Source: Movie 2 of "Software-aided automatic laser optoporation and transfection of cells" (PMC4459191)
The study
The authors build a microscope system with custom LabView software that picks positions on cultured cells from image contrast and fires femtosecond near-infrared laser pulses at them, to make transient holes in the membrane (optoporation). The paper's experiments use adherent Chinese hamster ovary (CHO) cells; the legend does not name the cells in this movie.

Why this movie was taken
It is a real-time screen recording of the software interface. Left: a still bright-field camera image of one field of view (about 220 × 280 µm according to the paper), used to find targets. Right: the live camera image. Below: controls, a shot counter and a clock (min:s). Green is the display colour of the bright-field image; no fluorescent marker is described for it. Open circles mark identified positions, filled circles positions already illuminated. The laser focus stays fixed; the motorized stage moves the sample. The panel shows a shutter opening time of 300 (unit cut off, probably ms) and 2 x and y steps. No scale bar.

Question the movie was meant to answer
How does the software choose positions and carry out laser illumination, and how do the still and live images behave during a run?

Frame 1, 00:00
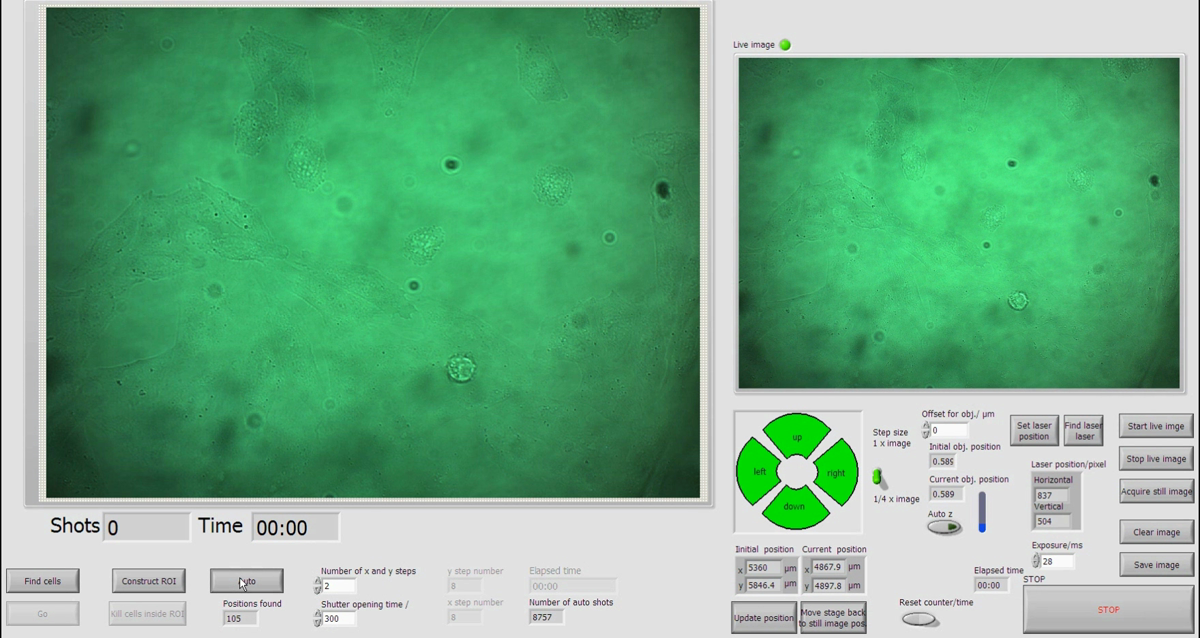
These are adherent cultured cells, probably the paper's CHO line, each sealed by a lipid bilayer that normally keeps DNA and most dyes out. A tightly focused femtosecond near-infrared pulse train can breach that bilayer locally. In other work, multiphoton absorption generates free electrons that disrupt the membrane at the focus, and calcium entering through the hole triggers vesicle fusion and patching within seconds to minutes. Molecules can enter before the hole closes. The run will test whether software can find cells by their own contrast and bring them one by one to the fixed focus.

The cells are now unshot in this run: the counter and clock read zero, no target circles are drawn, and the still and live views show the same field. The 105 positions and 8757 automatic shots listed are probably left from an earlier run, so previous exposure elsewhere in the dish is possible. Most cells are spread so thin that their edges barely refract light; the granular patches are probably thicker regions around nuclei, rich in organelles. One cell is rounded and refractile, which could mean mitosis, poor attachment or injury. Contrast selection should favour such thick regions, but might also pick the dark specks, which are probably debris.

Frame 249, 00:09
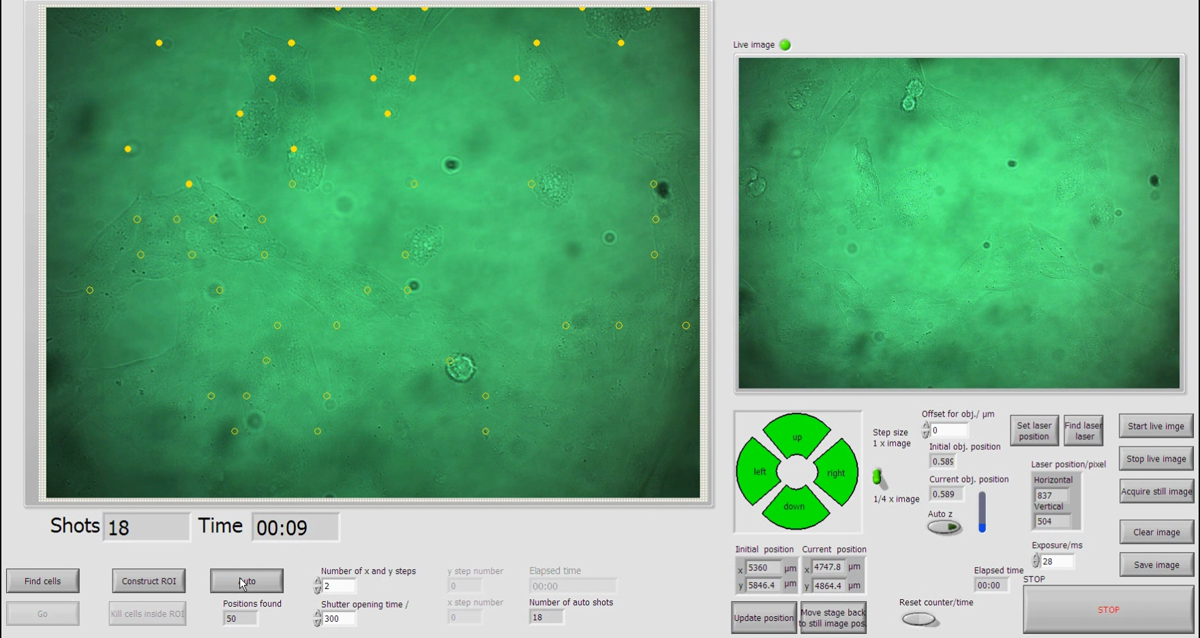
The cells are now being illuminated row by row, about two positions per second, and 18 of the 50 found have been visited. With a shutter time of 300 (probably ms), exposure would take over half of each cycle and stage travel the rest. Targets fall along faint margins of thin, spread cells as well as beside granular perinuclear regions, so contrast selection favours thick regions less than I suggested. One cell can therefore receive several hits, and some hits may miss its membrane.

The touching refractile pair entering the live view is probably a newly divided cell, but it arrived by stage travel. The main dark specks stay put while cells sweep past, so they lie in the optical path, not among the cells as I had guessed; open targets beside two of them are probably false positives.

No blebbing or rounding is evident, but the still image cannot update and no dye reports pores, so successful poration remains unproven.

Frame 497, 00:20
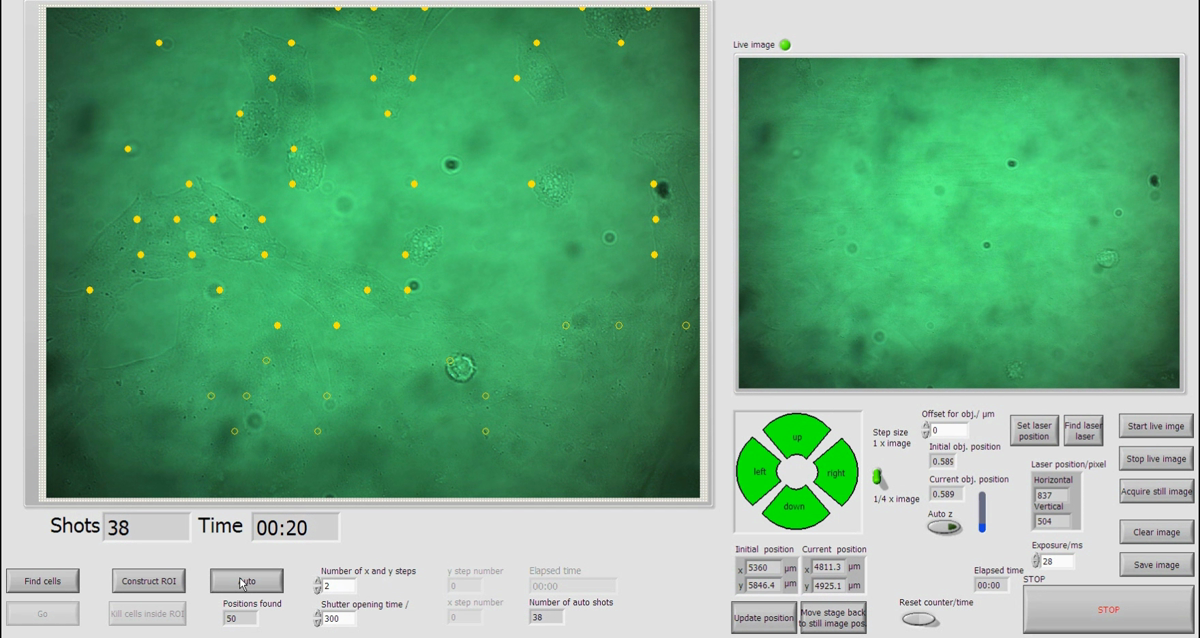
The cells are now being hit at about the same pace: 38 of 50 positions are done, 20 of them in about 11 s. Within each row the targets fill in the same direction, so the stage must travel back before the next row. The cluster of hits along the large, thinly spread cell and its neighbours means that one cell probably takes several exposures. If each pore forms, this would raise uptake but also calcium entry and the repair load. The earliest cells have had up to 20 s to reseal, so pores across the field are probably at different stages.

The rounded cell crosses the live view with the stage and keeps its smooth outline, but the target at its edge is still open, so its survival says nothing about laser tolerance. The spread cells fade from the live view now because stage motion blurs them, not because they detach. Both positions beside fixed specks have been fired on, so some dose probably missed cells. Poration remains unshown.

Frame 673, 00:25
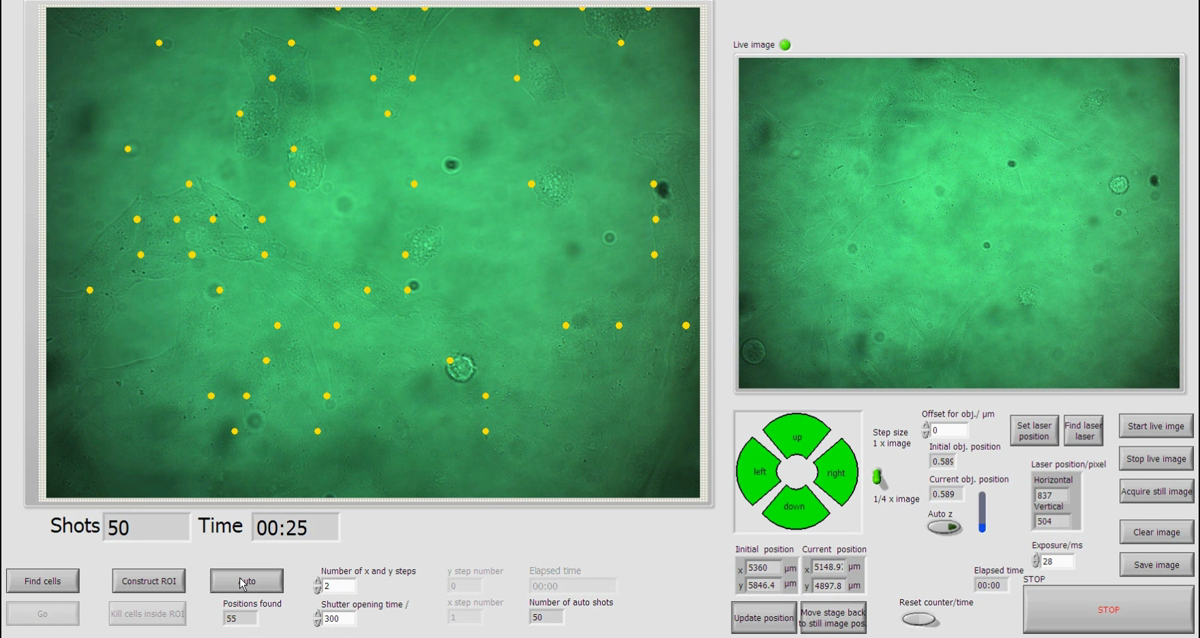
The software has now treated the whole first field: the last 12 of 50 positions were fired in about 5 s, leaving the latest-hit membranes only seconds to reseal and the earliest about 25 s. In other work CHO membranes opened by light took roughly 10 to 100 s to reseal (PMC10308995), so many pores here could still be open.

The rounded cell finally tests laser tolerance, because its edge position was fired by about 00:22. In the live view some 3 s later it stays round, with a sharp rim and granular interior, about 12 µm across as before, and shows no blebbing or bursting. Either it survived a small, quickly patched breach, or the pulse only grazed it; slower swelling or death could still follow. No gas bubble was detected at the focus at any stop, so the pulses have stayed gentle or missed. The thin, spread cells reappear whenever the stage pauses, with no obvious retraction, which supports motion blur rather than detachment.

Another rounded cell beyond the field's edge received no target. The stage readout has jumped about 280 µm, one field width, and 55 positions are now listed, probably new cells next door, though neither view shows them yet. Poration and uptake remain unmeasured.

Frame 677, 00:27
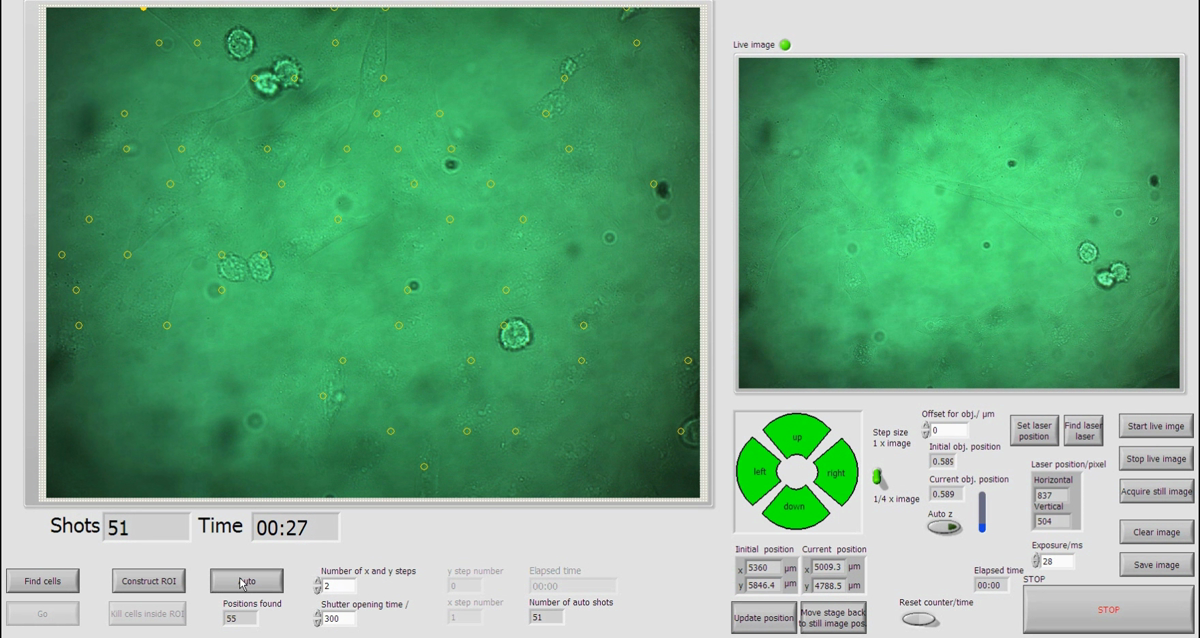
The software has moved on to a neighbouring patch of the culture and fired once there (51 in total), so nearly all these cells are still unexposed in this run. That makes the new still image a useful baseline: several cells are already round and refractile before their targets are fired, so the laser did not cause that rounding here. The touching bright pair and the flatter, granular pair are probably daughter cells at different stages of respreading after division, although loosely attached or dying cells could look similar.

Selection again mixes shapes: open targets touch both pairs and the edge of a lower rounded cell, but the single round cell near the bright pair seems to have none. Contrast therefore does not guarantee that every cell is dosed. The dark specks hold the same places in this different field, confirming that they are in the optical path, and they attract targets again. These false positives will probably recur in each field. Poration remains unmeasured.

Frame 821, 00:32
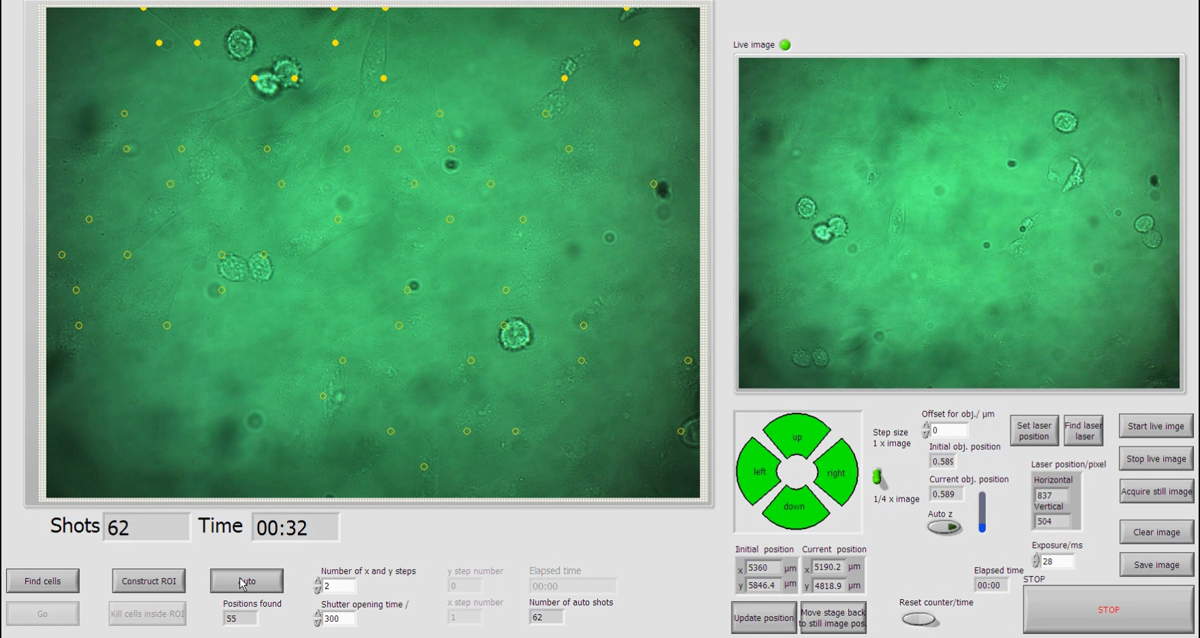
The laser has begun to make brief bubbles in the sample. As the bright, touching pair of presumed daughter cells took its second hit, at about 00:31, a small dark, round body appeared exactly at the focus on one cell's rim, and it was gone within half a second. Another, about 4 µm across, now sits at the focus against a small refractile cell body joined by a thin bridge to a granular one. Their appearance at the focus during a shot points to laser-made gas bubbles. In other work femtosecond pulses leave such bubbles, under 10 µm wide, mostly of dissolved air, and contact with them did not seriously harm cells (PMC9643501).

The pair remains joined, rounded and refractile about a second later, with no bursting or obvious swelling. Its bumpy rims were already present before firing, so they are probably surface folds rather than laser-induced blebs; later osmotic swelling is still possible. The single round cell beside it has no target, making it a useful, nearly unexposed neighbour.

A jagged, refractile cell at the field's upper edge was itself brought to the focus at about 00:28. It was already jagged, with a pale bulge, in the first view at that stop, and it looks the same now. The count rose from 51 to 62, about two per second, and the flatter, granular pair remains unshot. Poration is still unmeasured.

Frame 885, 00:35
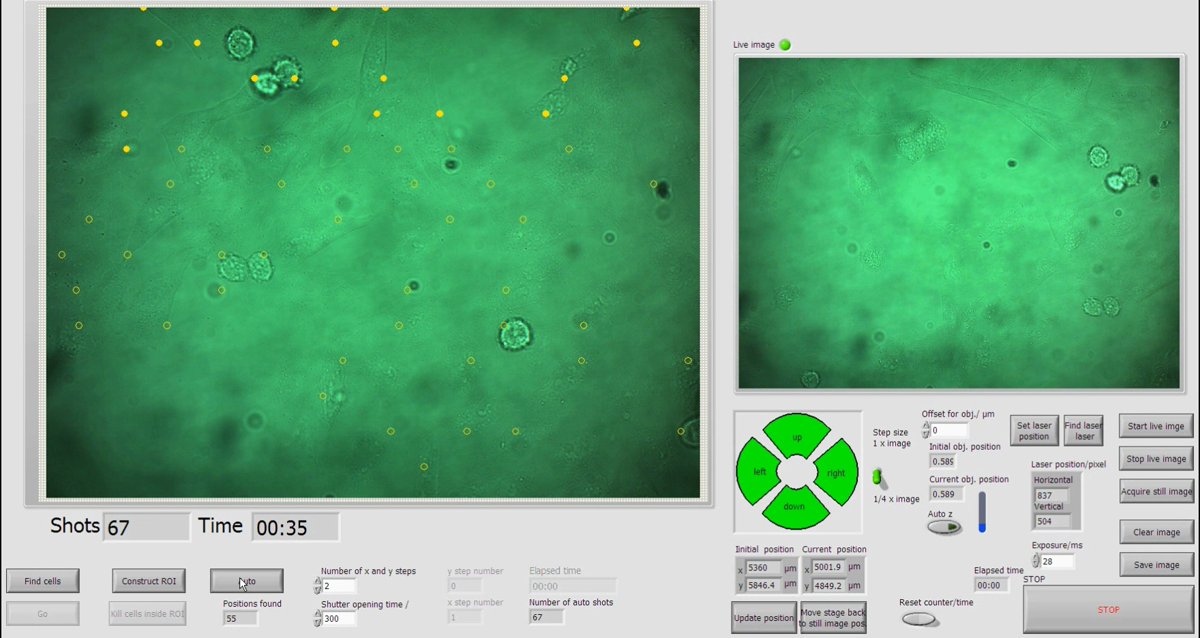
The presumed daughter pair has passed its first seconds after illumination without visible damage, even though a bubble formed on its rim. About 4 s after its margins were targeted, it is still joined and refractile, with the same bumpy rims, and it looks no more altered than the nearly unexposed round cell beside it. Any membrane breach was therefore small, patched or missed; swelling driven by lost ion balance could still take minutes.

Bubbles keep forming at some stops. One about 5 µm across appeared at the focus on a thin area and had shrunk to about 3.5 µm within 0.2 s. A smaller one formed at the margin of the granular body of the bridged, spindle-like cell, which has now been targeted in two successive rows, each time with a bubble. Its outline shows no obvious retraction, so neither repeat dosing nor bubbles have detached it yet.

Five more positions were fired in about 3 s, slightly slower than before, probably because this sparse row required longer stage travel. During travel the cells smear into streaks and return sharp within a second, directly confirming motion blur. The flatter, granular pair remains unshot, and pore formation and uptake remain unmeasured.

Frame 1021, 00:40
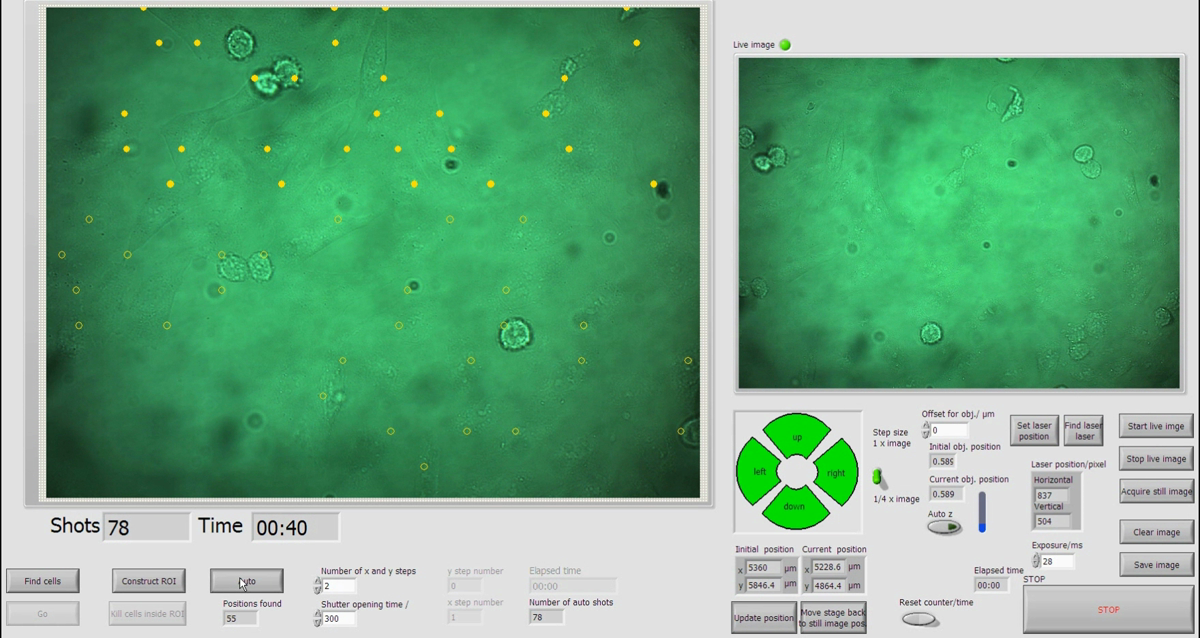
Bubbles now form at several stops in a row as the thinly attached cells take most of the dose: five appear exactly at the focus among the 11 positions fired in 5 s. They are about 3 to 6 µm across, and the clearest shrinks from about 5 to 3.3 µm within 0.3 s as its gas presumably redissolves. Such bubbles show that the pulses are depositing enough energy to free gas, but not that a membrane opened. Two targets lie beside fixed dark specks, so they were probably chosen for optical blemishes; one of them still made a bubble.

The spindle-like, bridged cell returns sharp in the live view about 6 s after its second target. It is still elongated, with no clear retraction, so its adhesions and cytoskeleton have held so far. The presumed daughter pair also looks unchanged some 9 s after firing. Resealing could explain both, but so could shots that never breached a membrane.

The jagged, refractile cell at the field's upper edge keeps its shape about 12 s after its edge target was fired. It is probably a shrunken or poorly attached cell. A smooth-rimmed touching pair lies beyond the field, so this field's targets cannot account for its shape.

The granular pair and lower rounded cell remain unshot, and uptake is unmeasured.

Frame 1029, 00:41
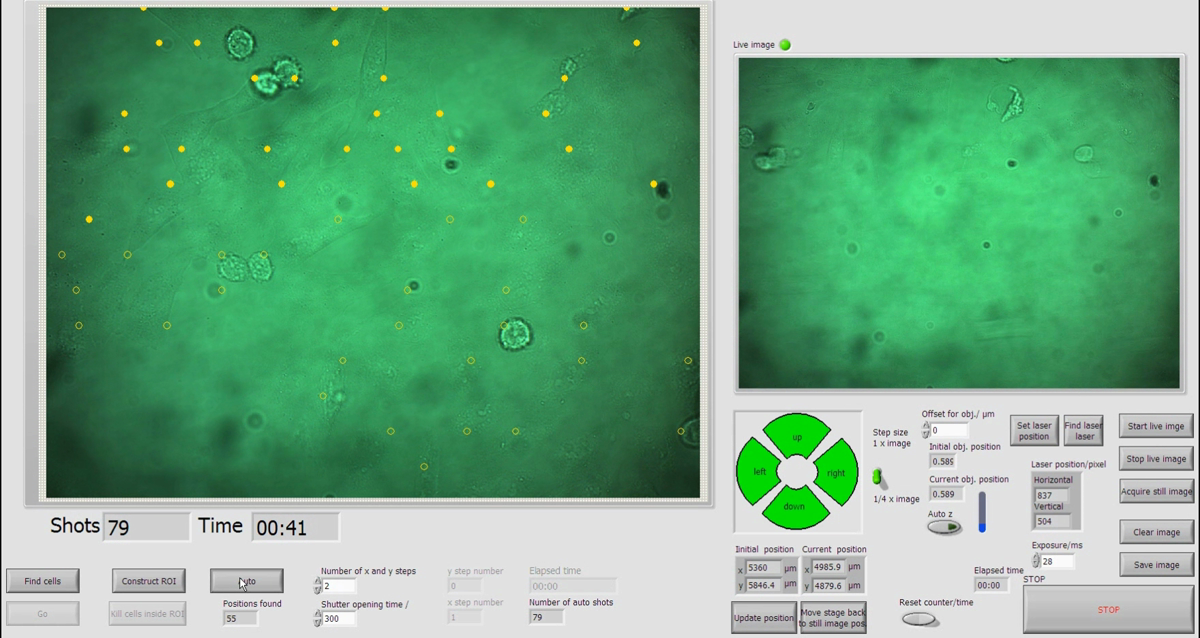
The cells get a brief pause here: only one new position is marked (78 to 79) while the stage carries the culture back about 240 µm to start the next row. That target lies on a faint, thinly spread area, so its hit on a membrane is uncertain.

No cell visibly changes. The lower rounded cell seems to vanish into streaks and the presumed daughter pair fades, but the camera caught the stage starting to move, so neither has lysed or detached. Just before the move the spindle-like cell was still elongated, giving no sign of retraction.

The jagged cell at the field's upper edge has a pale, smooth bulge beside its condensed body. This could be a large membrane bleb on an injured cell, where membrane has come away from the actin cortex, although a second overlying cell could look similar. Its edge target was fired at about 00:28, with the focus between bulge and body, but the bulge was already there in the first view at that stop and has not visibly grown in the 12 s since. The shot therefore probably did not cause it.

The granular pair is in the next row, so it should be illuminated within seconds. Uptake remains unmeasured.

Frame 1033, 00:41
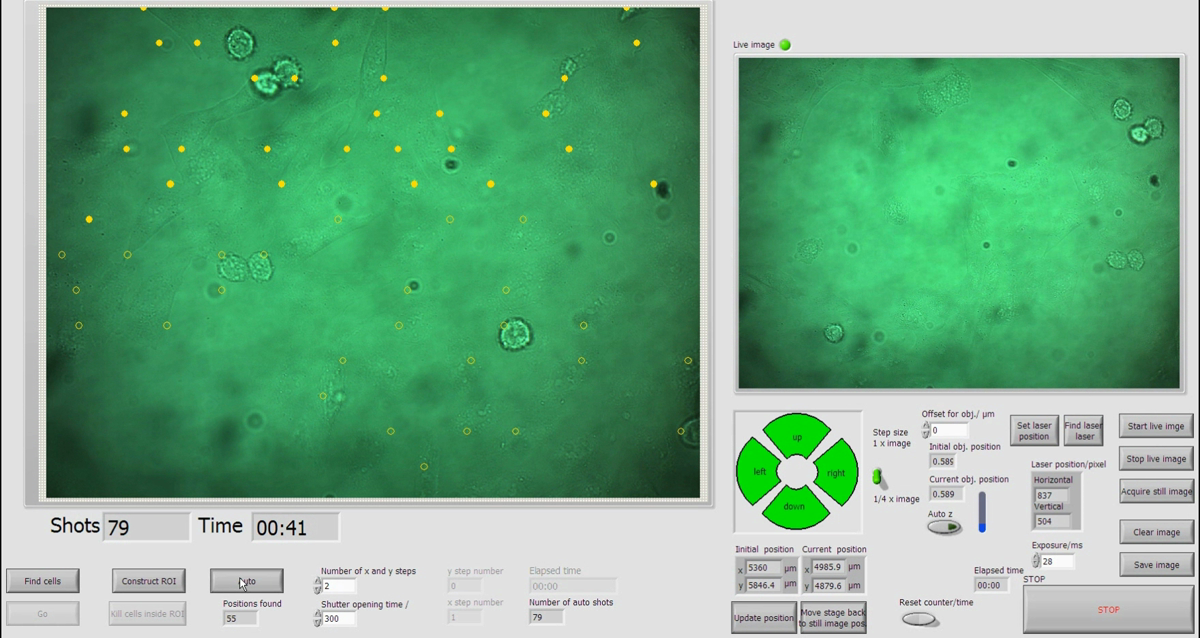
The culture has finished its return trip, and the presumed daughter pair is sharp again about 10 s after its margins were fired on. Both cells remain joined, with bright bodies and bumpy rims. The single round cell beside them, which has no target, has a similar rim and supports reading the bumps as normal surface folds of rounded cells. Any breach has not yet caused visible swelling, but a missed membrane would look the same.

The return also brings back cells of the first field, because the two fields adjoin. Its rounded cell, fired on at about 00:22, is still round some 19 s later and about 12 µm across, as it was before its shot, so it has neither burst nor swollen. The first field's granular, spread cell, targeted at about 00:16, also remains spread. This is the longest follow-up so far and makes early lysis of these cells unlikely.

The flatter granular pair is in focus and intact, giving a live pre-exposure view. Three targets in the current row come before its row. The count stays at 79 and the stage readout is unchanged while the live view catches up, so a filled mark may slightly precede the cell's arrival at the focus. Uptake remains unmeasured.

